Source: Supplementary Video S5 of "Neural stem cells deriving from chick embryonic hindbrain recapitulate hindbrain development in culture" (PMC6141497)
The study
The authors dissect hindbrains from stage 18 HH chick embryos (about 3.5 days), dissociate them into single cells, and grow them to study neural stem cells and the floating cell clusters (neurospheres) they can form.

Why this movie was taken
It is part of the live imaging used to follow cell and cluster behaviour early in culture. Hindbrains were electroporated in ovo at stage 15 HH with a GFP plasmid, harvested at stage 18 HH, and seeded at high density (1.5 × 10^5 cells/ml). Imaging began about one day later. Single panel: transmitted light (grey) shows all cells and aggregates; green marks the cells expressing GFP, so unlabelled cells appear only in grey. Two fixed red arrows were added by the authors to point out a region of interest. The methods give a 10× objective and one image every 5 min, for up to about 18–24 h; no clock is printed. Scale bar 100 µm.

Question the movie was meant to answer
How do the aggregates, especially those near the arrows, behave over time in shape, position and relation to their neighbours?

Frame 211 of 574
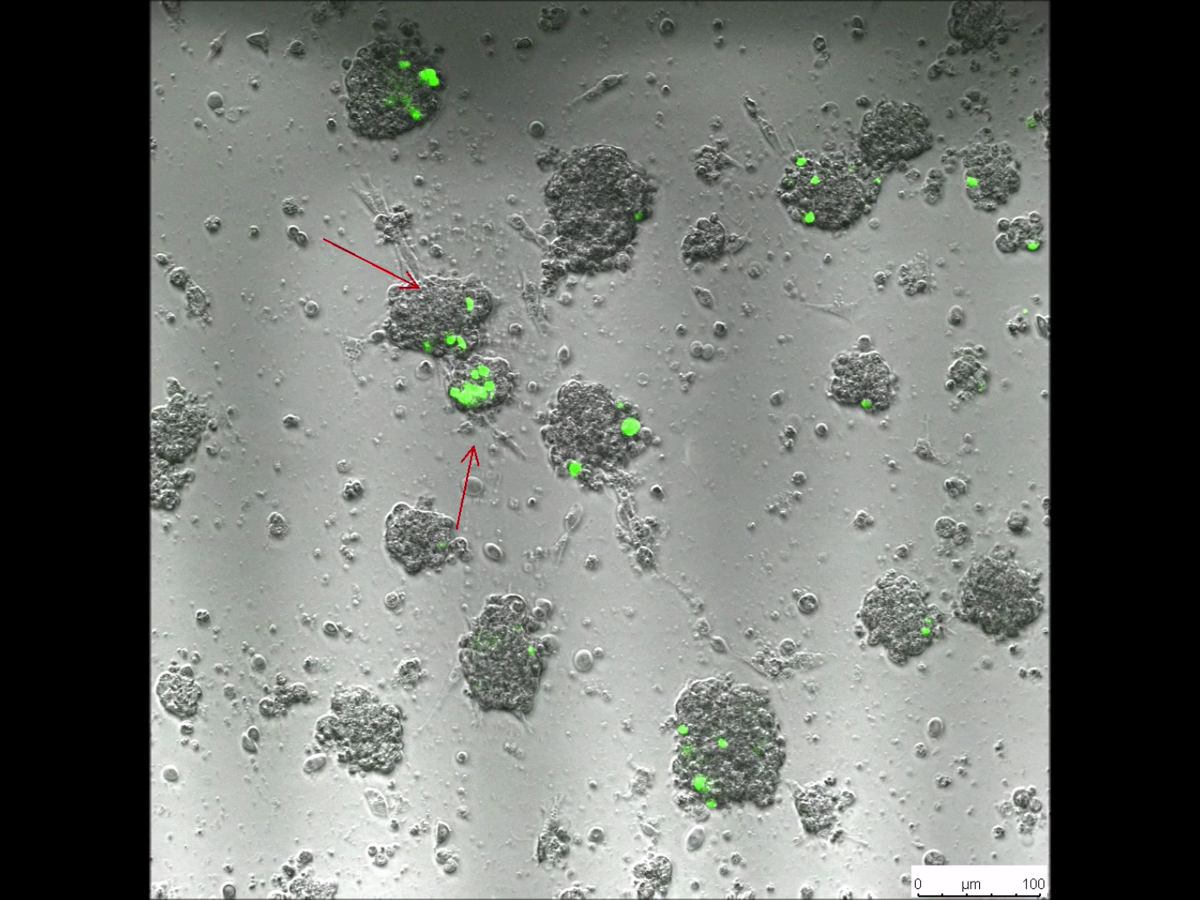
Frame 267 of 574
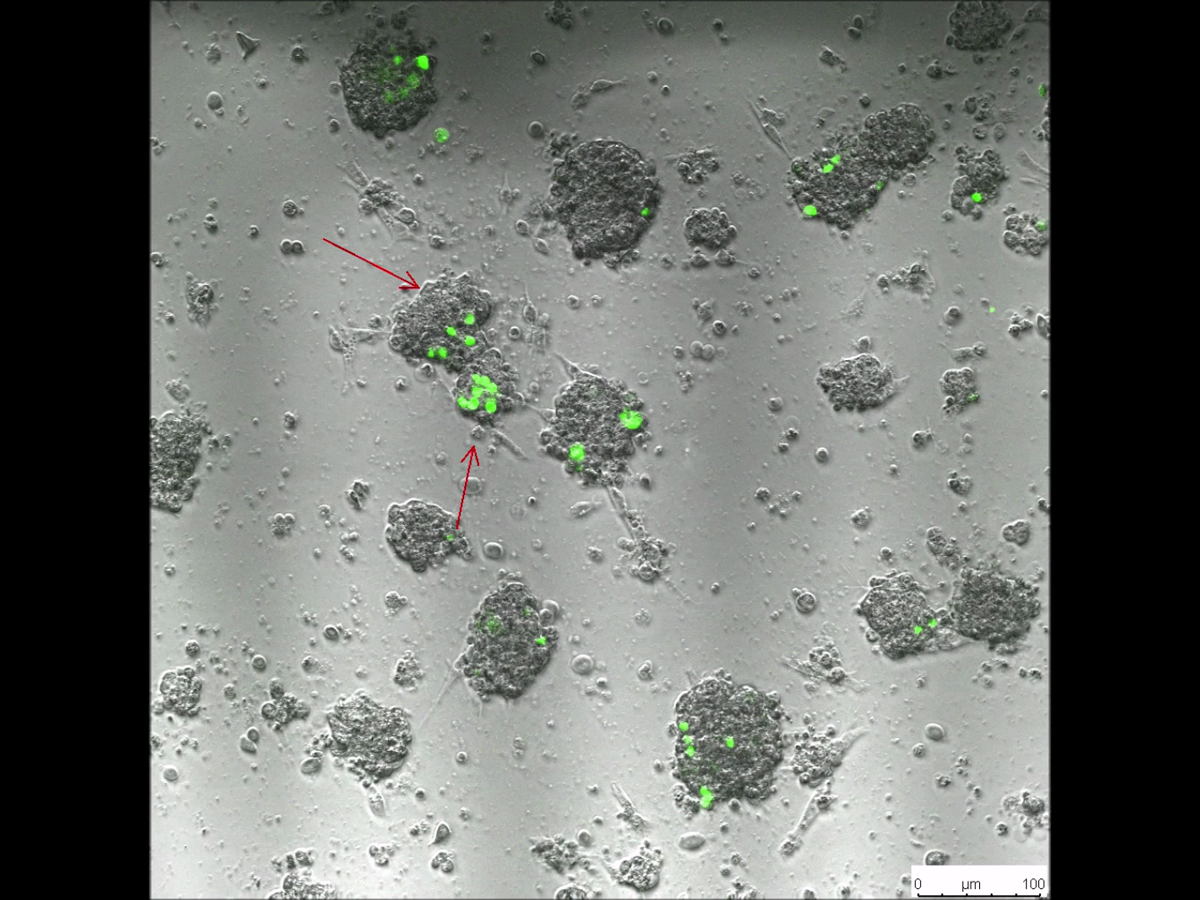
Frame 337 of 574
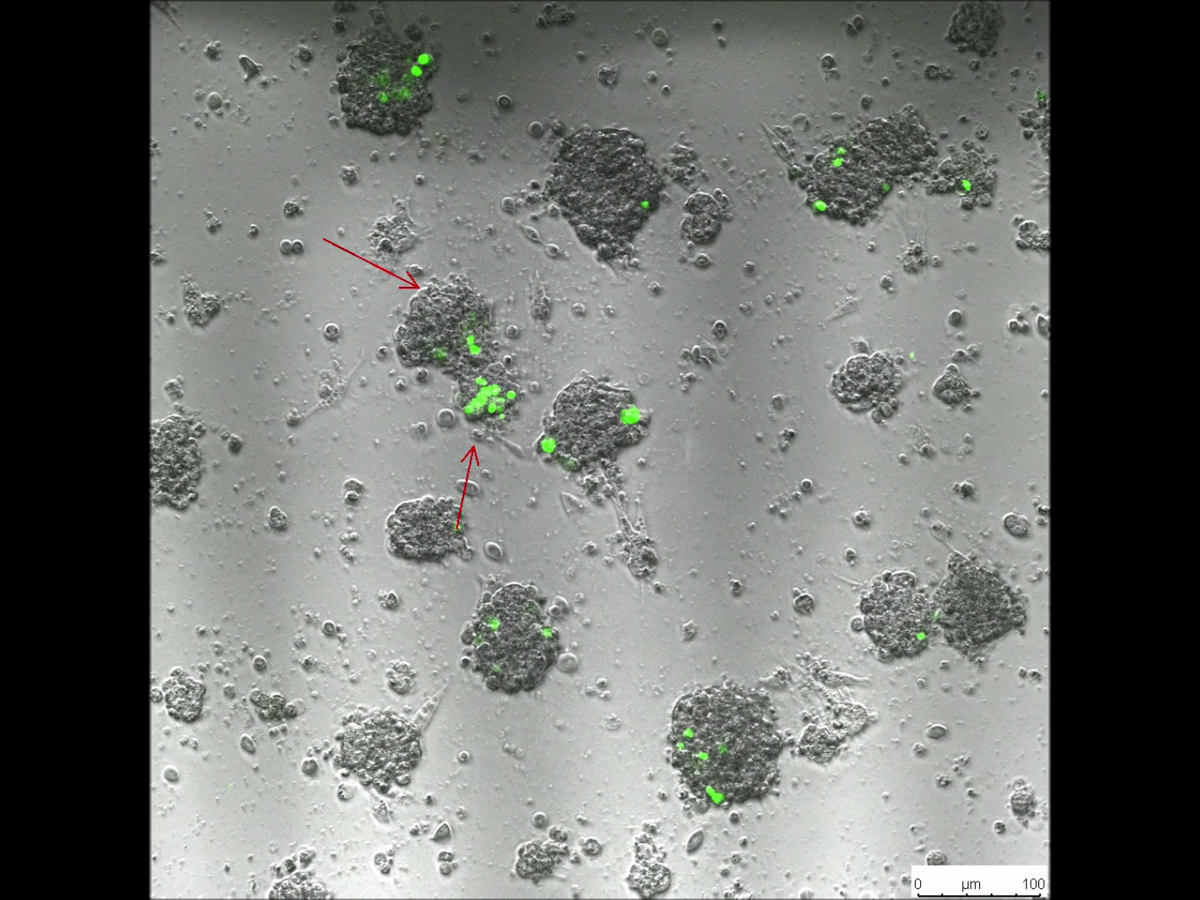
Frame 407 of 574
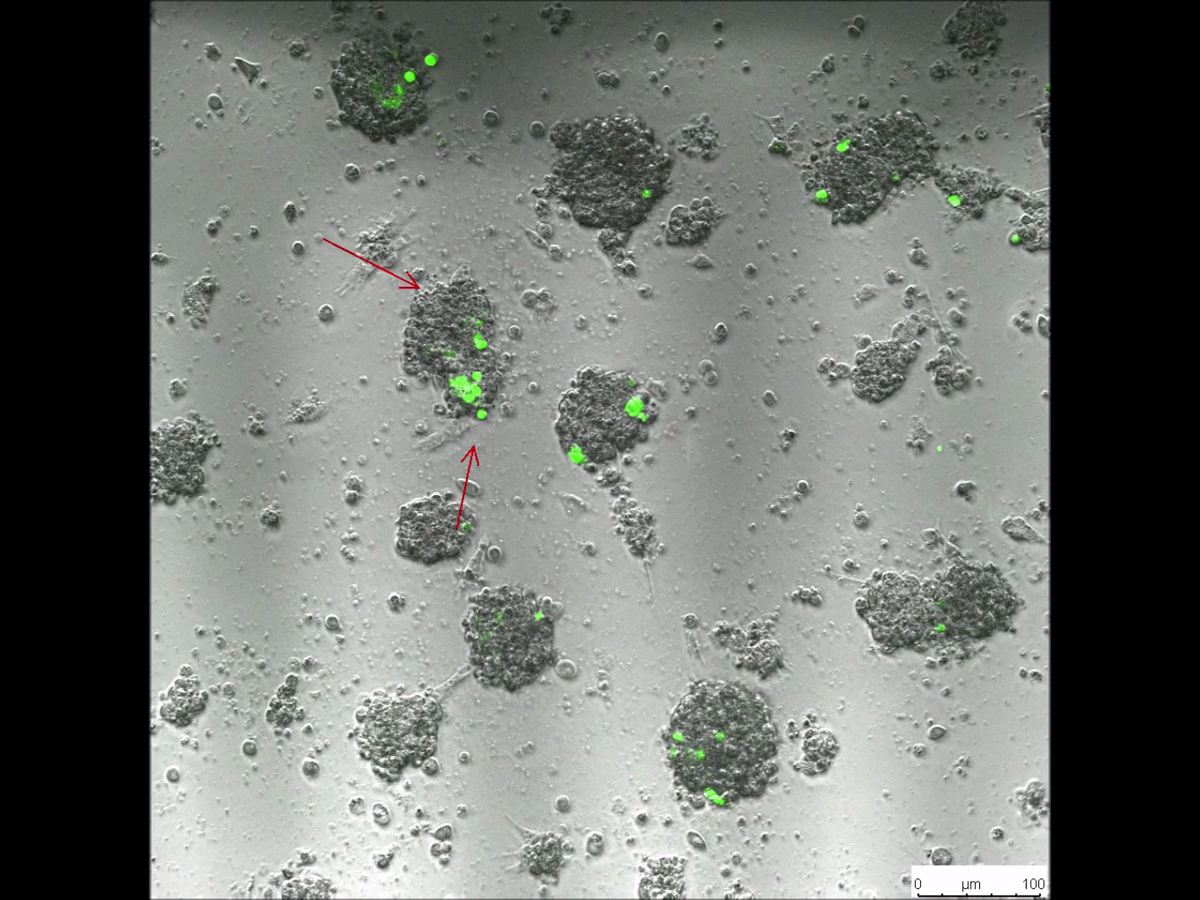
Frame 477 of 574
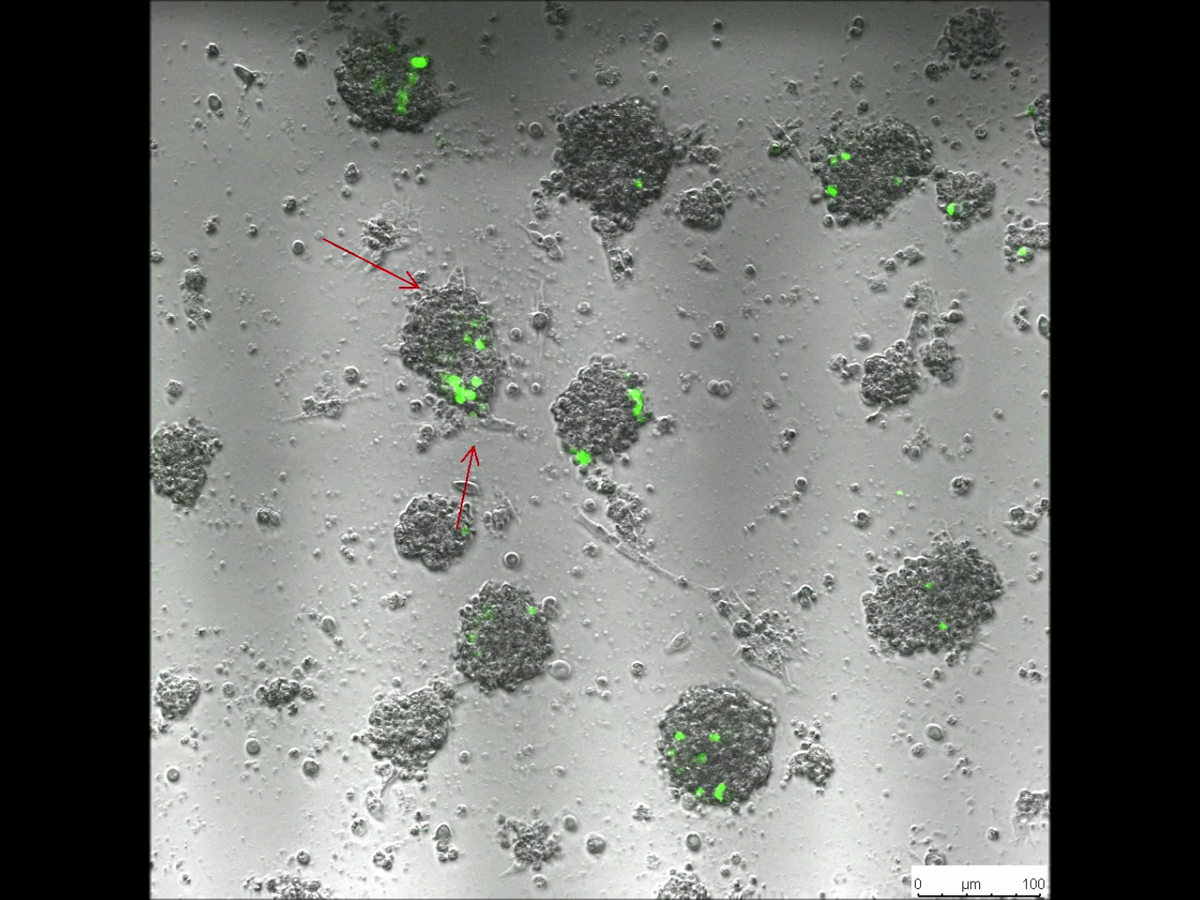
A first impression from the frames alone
One cell crossing between clusters becomes the tether that precedes their approach. Seen: an elongated cell leaves the oval cluster's edge, crosses the open dish, sits on the unlabelled cluster, and its trailing process later spans back to the oval cluster (about 400). The strand then shortens and thickens as the unlabelled cluster does most of the moving. Known: filopodia can start contact between neurospheres in other cultures. Inference: here a whole migrating cell may act as the courier that sets up a mechanical link, so rare motile cells could decide which clusters meet. The cluster also creeps before contact, so the tether is not the only mover.

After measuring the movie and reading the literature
A crossing cell docks as one cluster moves
In one event, a spindle-shaped cell left one cluster of embryonic brain cells and docked on a second, and at about that time the second cluster began moving towards the first, but nothing here tests whether the cell caused the movement.

The causal claim has not been tested. It needs removal of the crossing cell, force measurement or many pairs with and without such a cell, and these movies offer one event.

The event itself is real. With repeated frames removed and drift below a pixel, a spindle-shaped cell sits against the oval labelled cluster at frames 214-284 with a process towards its unlabelled neighbour. The body leaves at 289-309 and docks on the neighbour at 314-324. Its round inclusions can be seen as it sits there, and in a strand spanning both clusters at 394-409. That it is one cell throughout is likely, but inferred.

The first reader's test was whether velocity changes on attachment. It does, in time: no net approach from 205 to 320, then about 17 um/h, with a break at image 62, about frame 315 (61-64). Texture within the cluster agrees at 11 um/h. Several results count against a simple reading. The vertical part of the motion turned at frame 295, before docking, and the earlier long process brought no approach. The fit window was chosen after seeing the data. The cluster's peak speed is the highest of eight, but by little. A small clump also joined it at 344-359.

The order differs from the first reading. Some 22 um of approach happened before the strand visibly re-spans, so a visible tether did not start it. A cell pulling against the dish, or through the hair-thin fibre at 329, would fit; neither is shown. After 395 the unlabelled cluster is not clearly the main mover. The two clusters touch but have not become one by the end.

Elsewhere, two bridged pairs in the field closed, while the centre and arrowed clusters, with a process between them near 304, did not. In Supplementary Movie 9, one of two cable-joined spheres nears the other. No crossing cell was seen in four other movies, sampled sparsely.

The source paper reports fusion, cables with moving cells, and a detached cell contacting a remote cell before both merge. Optical-trap work shows contracting filopodia between neural progenitors, and enteric neurospheres move and fuse. What remains new is one crossing cell whose docking coincides with a cluster starting to move.

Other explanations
1. Coincidence: B moves by its own adherent cells (about 0.35). For: other clusters reach 15-22 um per 75 min; y turn before docking. Against: along-axis and centre-distance breaks at images 62-64 match docking.
2. Release: B lets go of lower-left attachments, rounds up or is shifted by the merging clump (about 0.2). For: cells left behind around 364-414; clump at 344-359. Against: movement starts near 320, before either; texture tracking, less dependent on the outline, agrees.
3. The strand at 400 belongs to another cell or to A (about 0.2, separate question from force). For: crowded edge, shape change between 389 and 404. Against: inclusions at each sampled frame.
4. Drift, focus or repeated frames (under 0.03): checks.

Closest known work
Nearest opened: PMC6141497, the source (opened in part). Same: a cell leaves a cluster, contacts a remote cell and both merge; clusters fuse; cables link spheres and carry cells. Left as new: one cell crossing to another whole cluster whose movement begins at about docking, n = 1.
PMC3367915 (opened, passages): filopodia of over 6 up to 12 um mediate neural progenitor adhesion, then contract and oscillate. Differs: filopodia and trapped cells, not a whole cell crossing a gap of about 50 um.
PMC10557225 (opened, passages): motile enteric neurospheres fuse, and cells move in and out of ganglia. Differs: no single crossing cell tied to onset in the passages read.
Not opened, listing only: PMC3222678 (neurite-coupled neuronal migration), PMC8074759 (protrusions in tumour cell clustering), PMC4448751 (adhesion in avian enteric neural crest).

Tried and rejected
Two texture segmentations leaked or merged clusters; a run gave no output; a confined segmentation replaced them.
Rejected: a visible spanning tether starts the approach. B's break precedes re-spanning by about 16 distinct images, about 80 min.
Corrected from my first version: before docking A moved away from B along the axis (+11.6 um at 5-205, +8.7 at 205-290), and centre distance rose after frame 175; the early fall in gap goes with growth of B's mask (6052 to 8746 px).
Other pairs in the field, by eye: right-edge pair with cells spanning the gap closed; upper-right pair, with small cells between, closed; centre and arrowed clusters with a process between them did not. None had a crossing cell that could be followed.
S9: upper edge steady, lower edge up about 70 px, no length scale measured.

